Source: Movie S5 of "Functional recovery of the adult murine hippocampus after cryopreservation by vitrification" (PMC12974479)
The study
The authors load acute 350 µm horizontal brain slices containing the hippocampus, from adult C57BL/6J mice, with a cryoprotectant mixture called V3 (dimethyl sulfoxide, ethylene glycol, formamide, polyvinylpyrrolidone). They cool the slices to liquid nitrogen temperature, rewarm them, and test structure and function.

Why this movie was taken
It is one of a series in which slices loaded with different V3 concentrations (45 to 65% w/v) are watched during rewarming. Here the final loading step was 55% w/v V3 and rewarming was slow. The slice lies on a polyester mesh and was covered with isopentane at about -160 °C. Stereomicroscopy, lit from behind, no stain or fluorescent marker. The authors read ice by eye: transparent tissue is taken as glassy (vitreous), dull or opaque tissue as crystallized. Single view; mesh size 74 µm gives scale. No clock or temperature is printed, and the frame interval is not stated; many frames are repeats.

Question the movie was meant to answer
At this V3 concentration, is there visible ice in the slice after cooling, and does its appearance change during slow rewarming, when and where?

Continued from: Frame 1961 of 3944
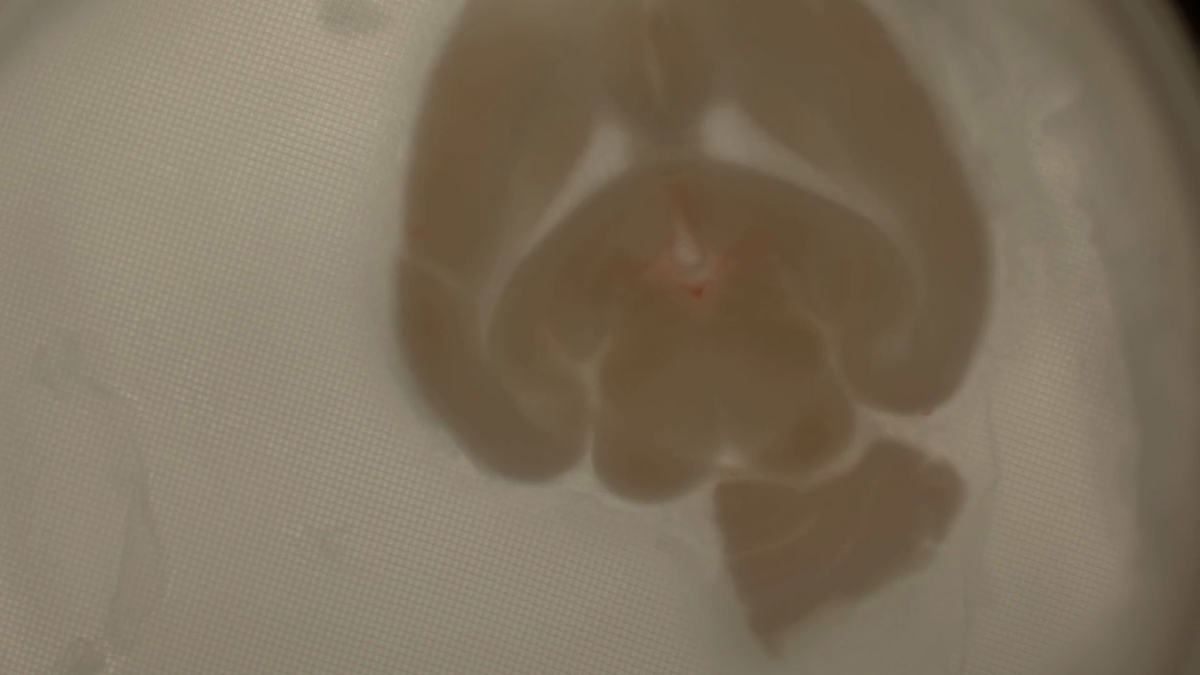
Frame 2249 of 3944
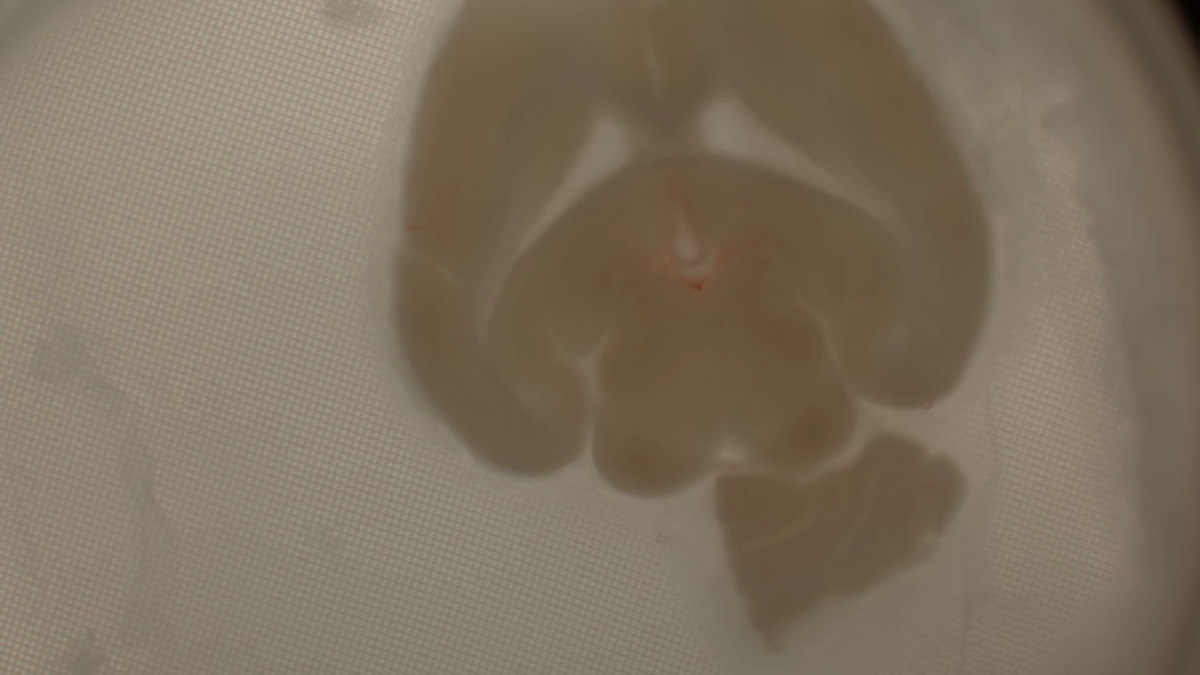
The slice continues to pale, so more ice is probably dissolving as it warms. Cortex, hippocampi and midbrain all brighten gradually, taking the recovery from about a fifth to about a third of the light lost during dulling. The hemisphere that dulled first still leads, but the opposite cortex and the cerebellar piece, almost unchanged before, now clearly join in. Bare mesh does not brighten over the interval, so a lighting change cannot explain it.

White matter is changing with it. The fimbria-fornix arch is no longer paler than the grey matter behind it, and the lateral tracts keep only part of their excess brightness. If ice in water-rich grey matter made it darker than the tracts, the difference should shrink as that ice melts, which strengthens the case for partial melting. The lateral cortical slit and some cerebellar streaks soften and the blood traces at the midline fade slightly, which a focus change or surface fluid could also produce.

Grey matter is still well short of its starting translucency, so much of the ice remains. The posterior midbrain, cortex and cerebellar piece sit slightly farther forward, but nearby marks outside the tissue appear to move too, so dish movement or optical change is likelier than tissue shrinkage.

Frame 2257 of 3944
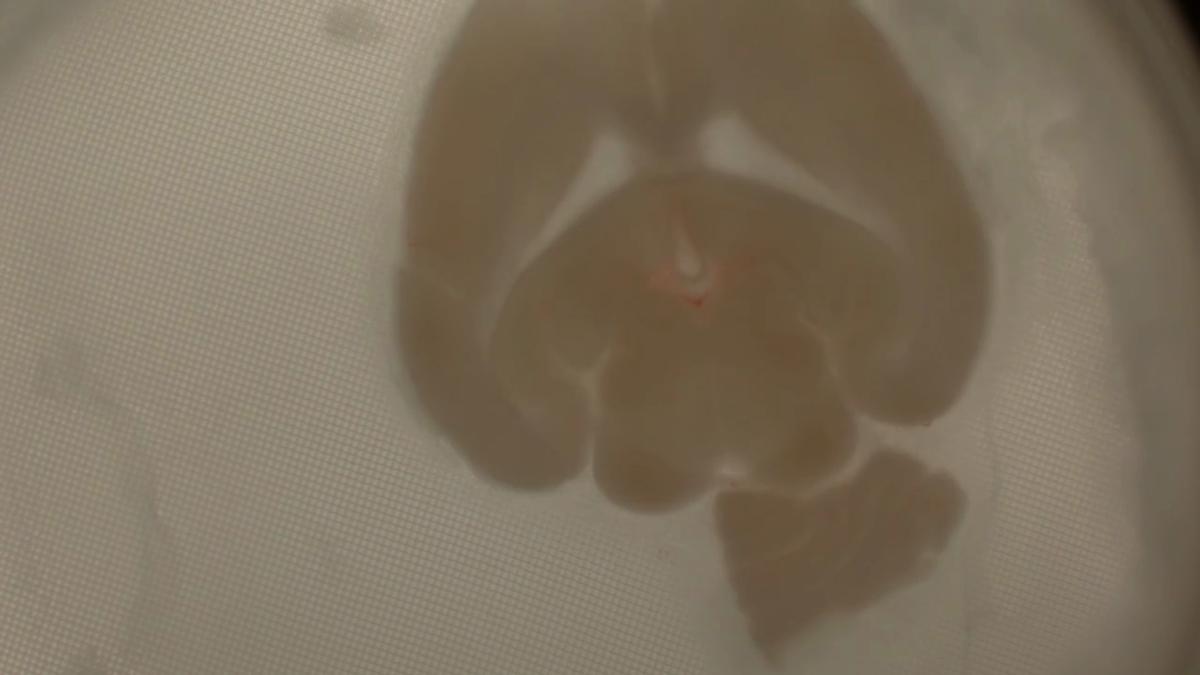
The slice does not visibly change state in this short interval. Cortex, hippocampi, midbrain and cerebellar piece all stay at their partly paled but still dull level, and the lateral tracts are still slightly paler than grey matter, so remaining ice probably persists. So brief a pause does not contradict the slow melting proposed in my last note.

The whole slice and the cerebellar piece move posteriorly together, as do marks on the mesh and dish, while the spacing between ventricles, hippocampi and midbrain lobes is preserved. This is a nudge of the dish or camera, not swelling or contraction as ice changes. It runs opposite to the small forward displacement in my last note, which strengthens the view that the earlier shift was not tissue shrinkage either.

The cerebellar streaks and the lateral midbrain patch look slightly softer, but the shift itself and a little blur are enough to explain that, so it says nothing firm about thawing.

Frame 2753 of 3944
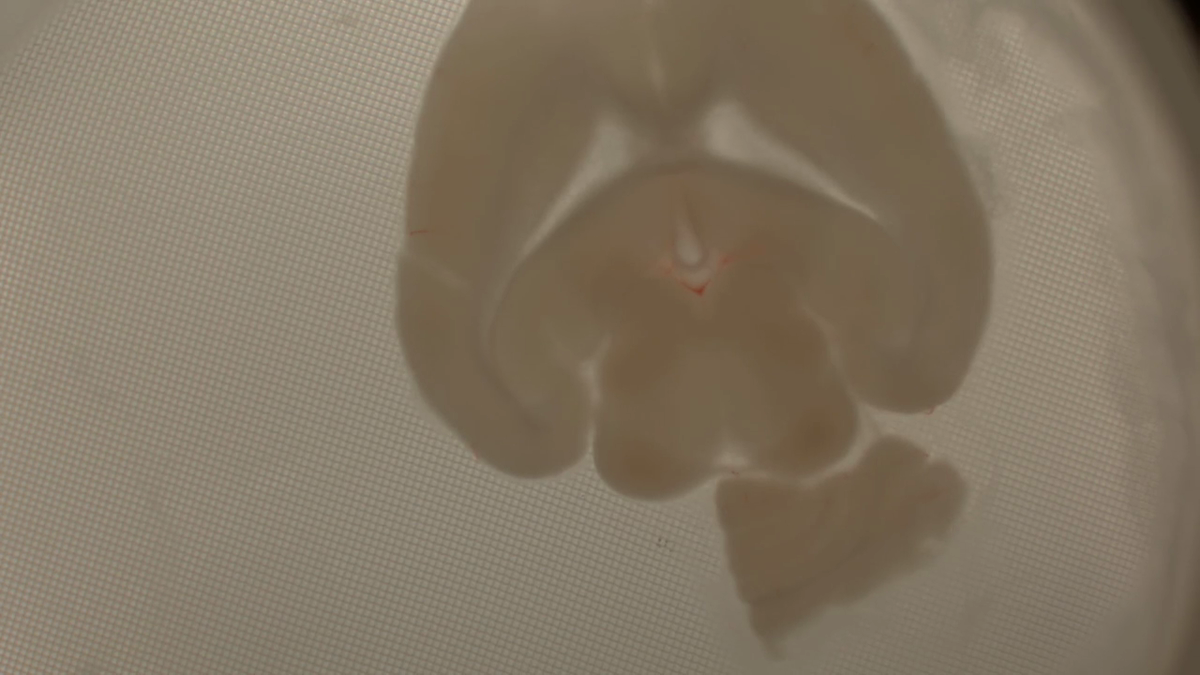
The slice goes on losing ice, and the loss speeds up in the later part of the interval: as it warms, crystals dissolve back into the V3 between them and scatter less light. Cortex, hippocampi, midbrain and cerebellar piece all pale, and the tissue as a whole goes from about a third to about 60% of the light lost during dulling. The hemisphere that dulled first stays ahead, while the opposite lateral cortex and the cerebellar piece trail at about half. The midbrain keeps pace; it looks darker mainly because it was darker than cortex and hippocampus from the start, as were its paired posterolateral patches.

White matter supports a change inside the tissue. The callosum and the hippocampal border now look greyish and darker than neighbouring grey matter in places, a partial return toward the starting contrast, as expected if ice scatter in grey matter falls and myelin scatter dominates again. The pale cerebellar streaks are lost, and faint dark banding begins to replace them.

Surface clearing contributes too: the veil beside one cortex recedes, the mesh sharpens, and the midline blood traces become crisper. Frost or film loss could thus explain some of the paling. Grey matter is still duller than at the start, so melting is incomplete, and lost ice would not mean undamaged cells.

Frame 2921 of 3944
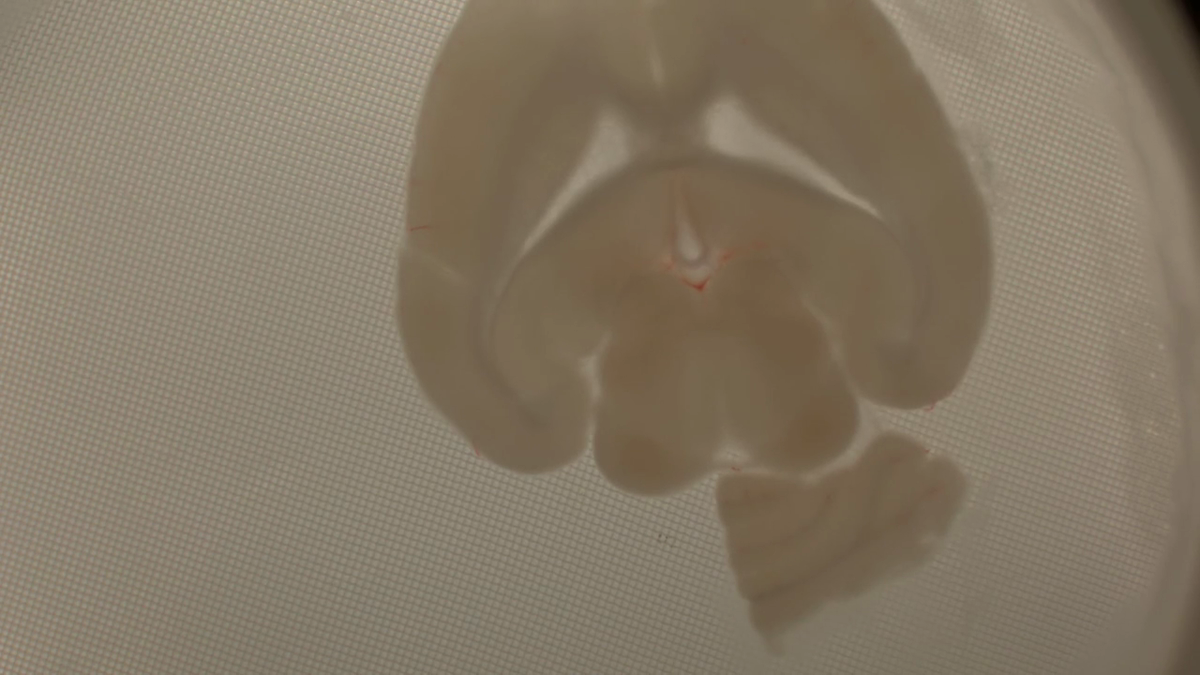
The slice is probably losing more ice as warming lets crystals dissolve back into the V3 solution. The cerebellar piece now gives the clearest evidence: distinct dark curved bands emerge in it, most likely folial white matter, where pale streaks lay earlier. Cortex and hippocampi pale at the same time, and the callosal, lateral and hippocampal-border tracts stand out more clearly as darker bands, most strongly against the hippocampi.

This return of the starting contrast strengthens the partial melting proposed in my earlier notes. Thinning surface frost could sharpen outlines, and the veil near the dish rim does recede into droplets, but it would not readily turn pale tracts dark. Falling ice scatter in water-rich grey matter, leaving myelin scatter to dominate, explains it better.

The midbrain pales as fast as the rest: its centre clears and its midline seam reappears. Its posterolateral patches stay darker, but both were already visible, in the same places, in the first frames, so local anatomy, perhaps the inferior colliculi, explains them better than residual ice. Clearing is steady rather than abrupt; about three quarters of the lost light has returned, with the late-dulling cortex and cerebellar piece furthest behind.

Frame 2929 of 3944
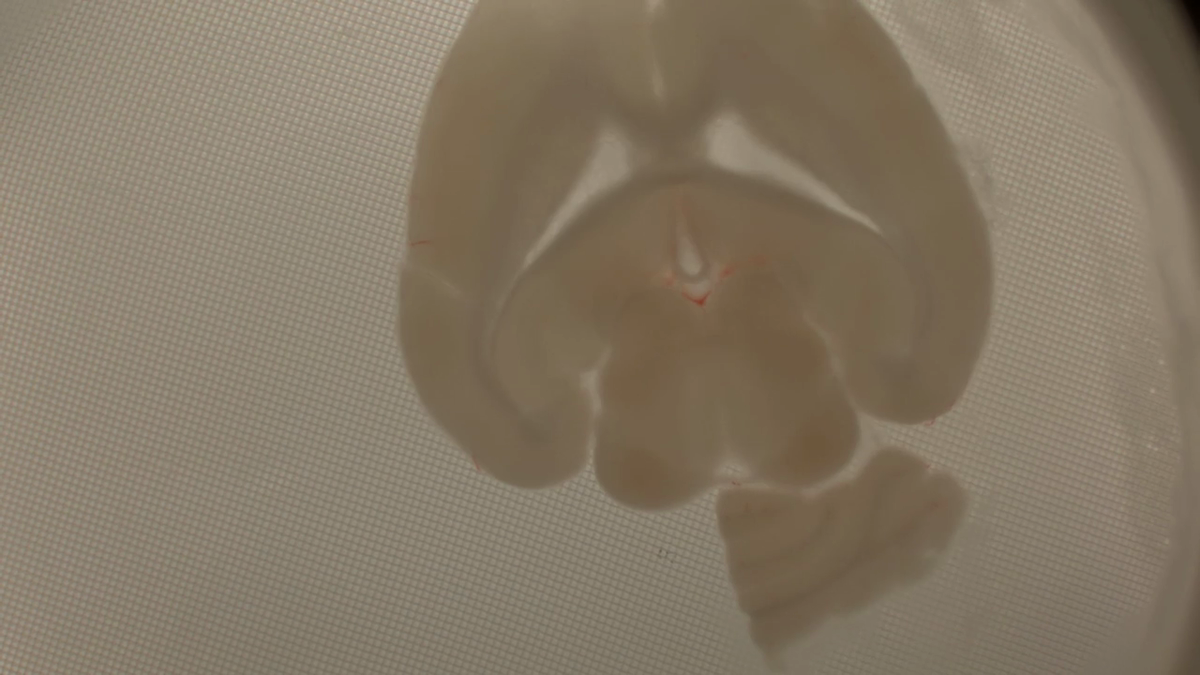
The slice does not clearly change state in this short interval. Cortex, hippocampi and the cerebellar piece stay at their partly cleared level, and the callosal, lateral and folial tracts remain darker than neighbouring grey matter. The recovered contrast therefore persists, which fits myelin scatter dominating again as ice scatter falls.

The slice and cerebellar piece jump posteriorly together early in the interval, as do the marks on the mesh and the droplets near the dish rim. The ventricles, hippocampi and midbrain lobes keep their spacing, so this is another dish or camera movement, not tissue swelling as ice melts.

The midbrain looks marginally paler, leaving its posterolateral patches slightly more distinct. That could be continued slow melting around them, but the difference is small and coincides with the jump, so lighting or focus could account for it. It adds nothing to the reading of the patches as local anatomy.

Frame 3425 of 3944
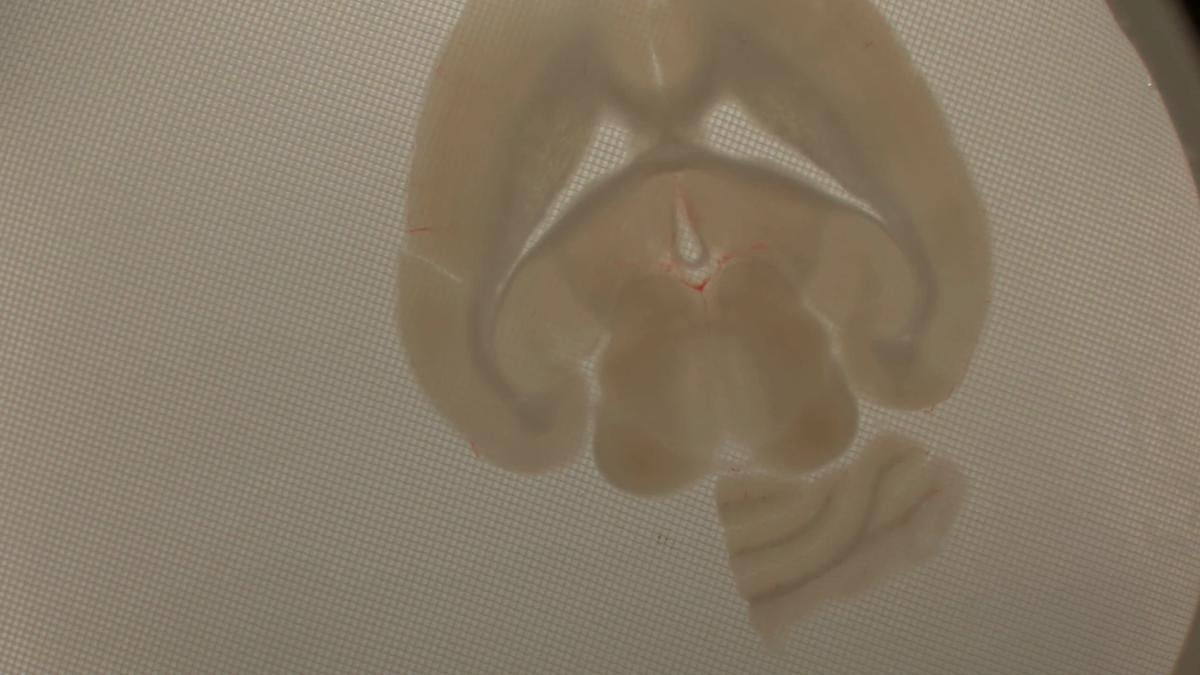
The slice has probably lost nearly all of its visible ice, as warming lets crystals dissolve back into the surrounding V3. Clearing is fast until about frame 3200 and then levels off. Cortex and hippocampi pale to about their starting translucency, the callosal and hippocampal-border tracts become sharply darker, and the cerebellar white matter forms crisp bands. A boundary also emerges between each hippocampus and the thalamus medial to it, as expected once differences in myelin and cell packing, rather than ice, set the contrast.

The ventricles show the same transition: the regular mesh behind them comes through and sharpens. It looks unlike the network I saw there at the start, which had irregular gaps between rounded dark bodies. Those bodies are gone, as are the spots in the hippocampi and thalamus, so they were not fixed anatomy and were most likely ice crystals in tissue and residual solution. Frost loss surely adds to the sharpening too, since the dish rim clears.

The midbrain is darker than cortex and its posterolateral patches remain, as they were before any dulling, which fits local anatomy. Restored translucency does not show that membranes or synapses escaped ice damage.

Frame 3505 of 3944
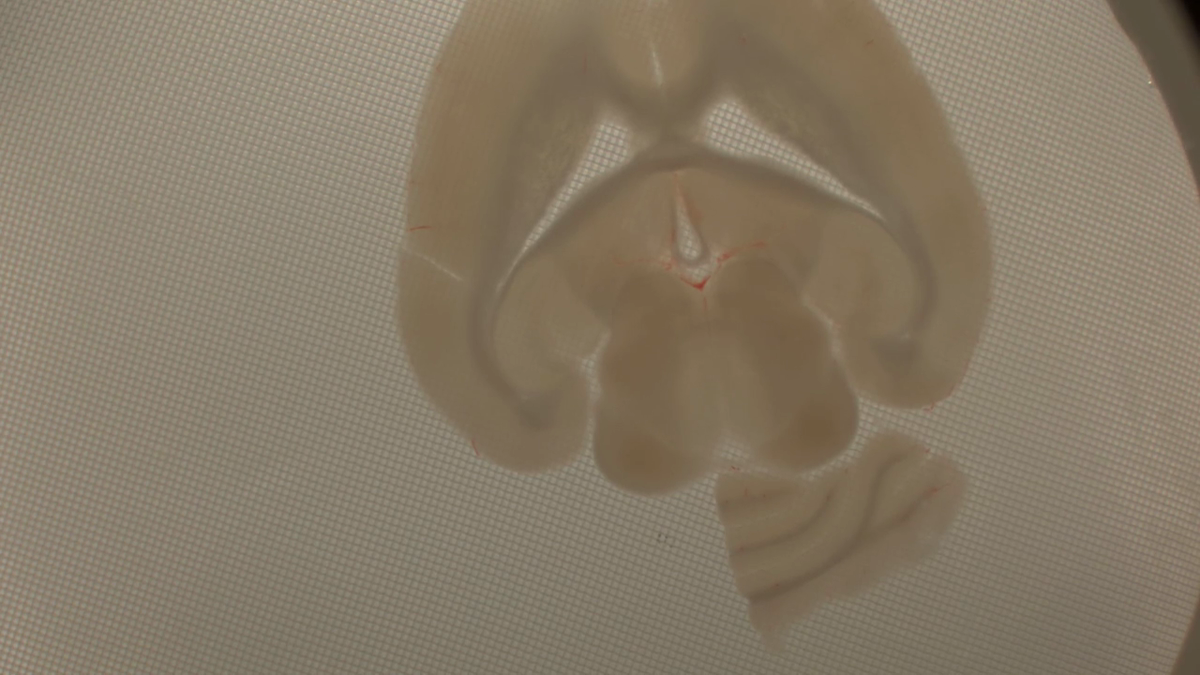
The slice has settled into its cleared state, and nothing clearly changes over this interval. Cortex, hippocampi and cerebellar piece keep their translucency, the callosal, hippocampal-border and folial tracts stay darker than grey matter, and the mesh remains sharp through the ventricles. This plateau, after the fast clearing described in my last note, suggests that most of the ice large enough to scatter light has already dissolved into the V3 solution, leaving myelin and tissue density to set the contrast. Slower warming could also cause a pause, but there is no dull grey-matter patch still waiting to clear.

The midbrain's posterolateral patches hold their shape and darkness on both sides while the rest stays clear. Residual ice should shrink with warming, so this agrees with the local anatomy inferred from their presence in the first frames. Tissue outlines and ventricular gaps also stay constant, so no gross swelling accompanies the thawed state, although damage to membranes or synapses would be invisible at this scale.

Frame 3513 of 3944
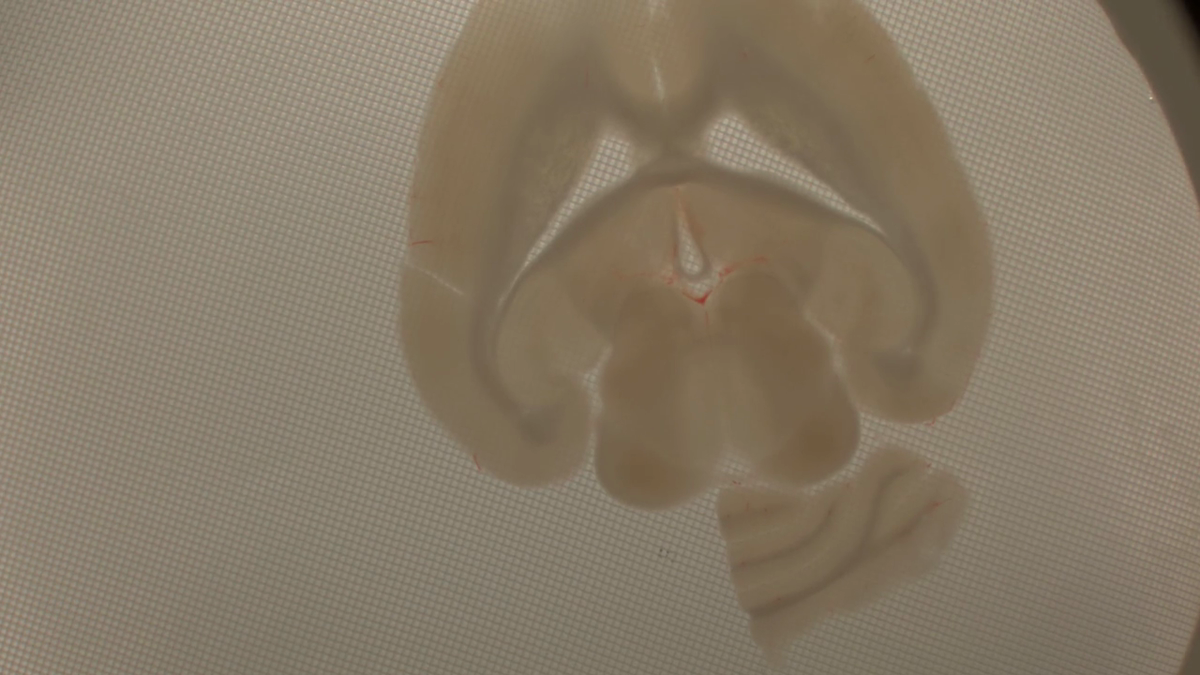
The slice stays in its cleared state and does not visibly change in this short interval. Cortex, hippocampi and the cerebellar piece keep their translucency, the callosal, hippocampal-border and folial tracts remain darker than grey matter, and the mesh is still sharp through the ventricles. Myelin and tissue density therefore still seem to set the contrast, with no dull patch to suggest that ice has returned or is still dissolving.

The slice and cerebellar piece jump posteriorly together, as do the small marks on the mesh and at the dish rim. The ventricles, midline gap and midbrain lobes keep their size and spacing, so this is another dish or camera movement rather than osmotic swelling or collapse of thawed tissue.

The midbrain's posterolateral patches hold their shape and darkness on both sides, as anatomy should.

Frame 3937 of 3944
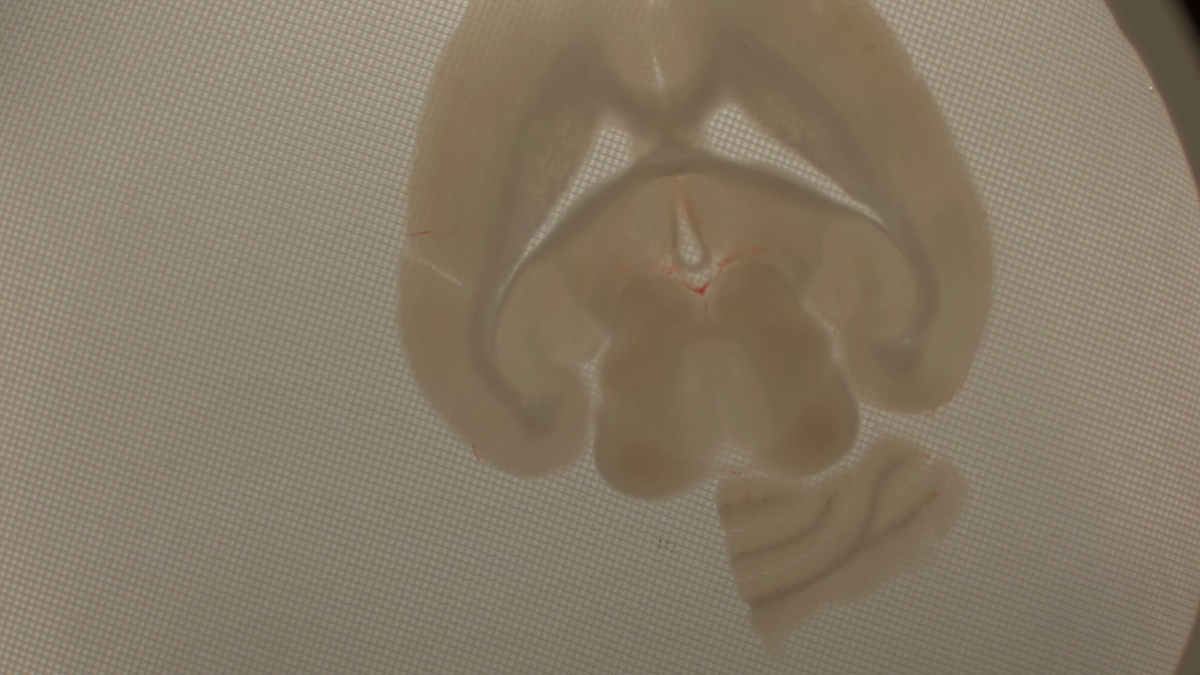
The slice holds its cleared state to the end of the movie. Cortex, hippocampi and cerebellar piece stay translucent, callosal, hippocampal-border and folial tracts stay darker, and the mesh remains sharp through the ventricles. This longer plateau makes a mere pause in melting unlikely, so probably almost all light-scattering ice has dissolved. The midbrain's paired posterolateral patches, present from the first frame, persist as fibre-rich or dense tissue should. The slice drifts slightly forward with marks on the mesh, so it is not shrinking.

Overall, tissue loaded with 55% V3 was mostly translucent after cooling but carried scattered rounded spots, probably ice. It dulled during slow rewarming, starting in one lateral cortex and sweeping across the slice, then gradually cleared, with the side that dulled first leading. This fits partial crystallization on cooling, devitrification of the glassy remainder on warming, and then melting: 55% V3 limited ice during cooling but did not prevent it during slow warming. Surface frost contributed, and temperature was not shown. The preserved outlines cannot tell whether ice injured membranes or synapses.

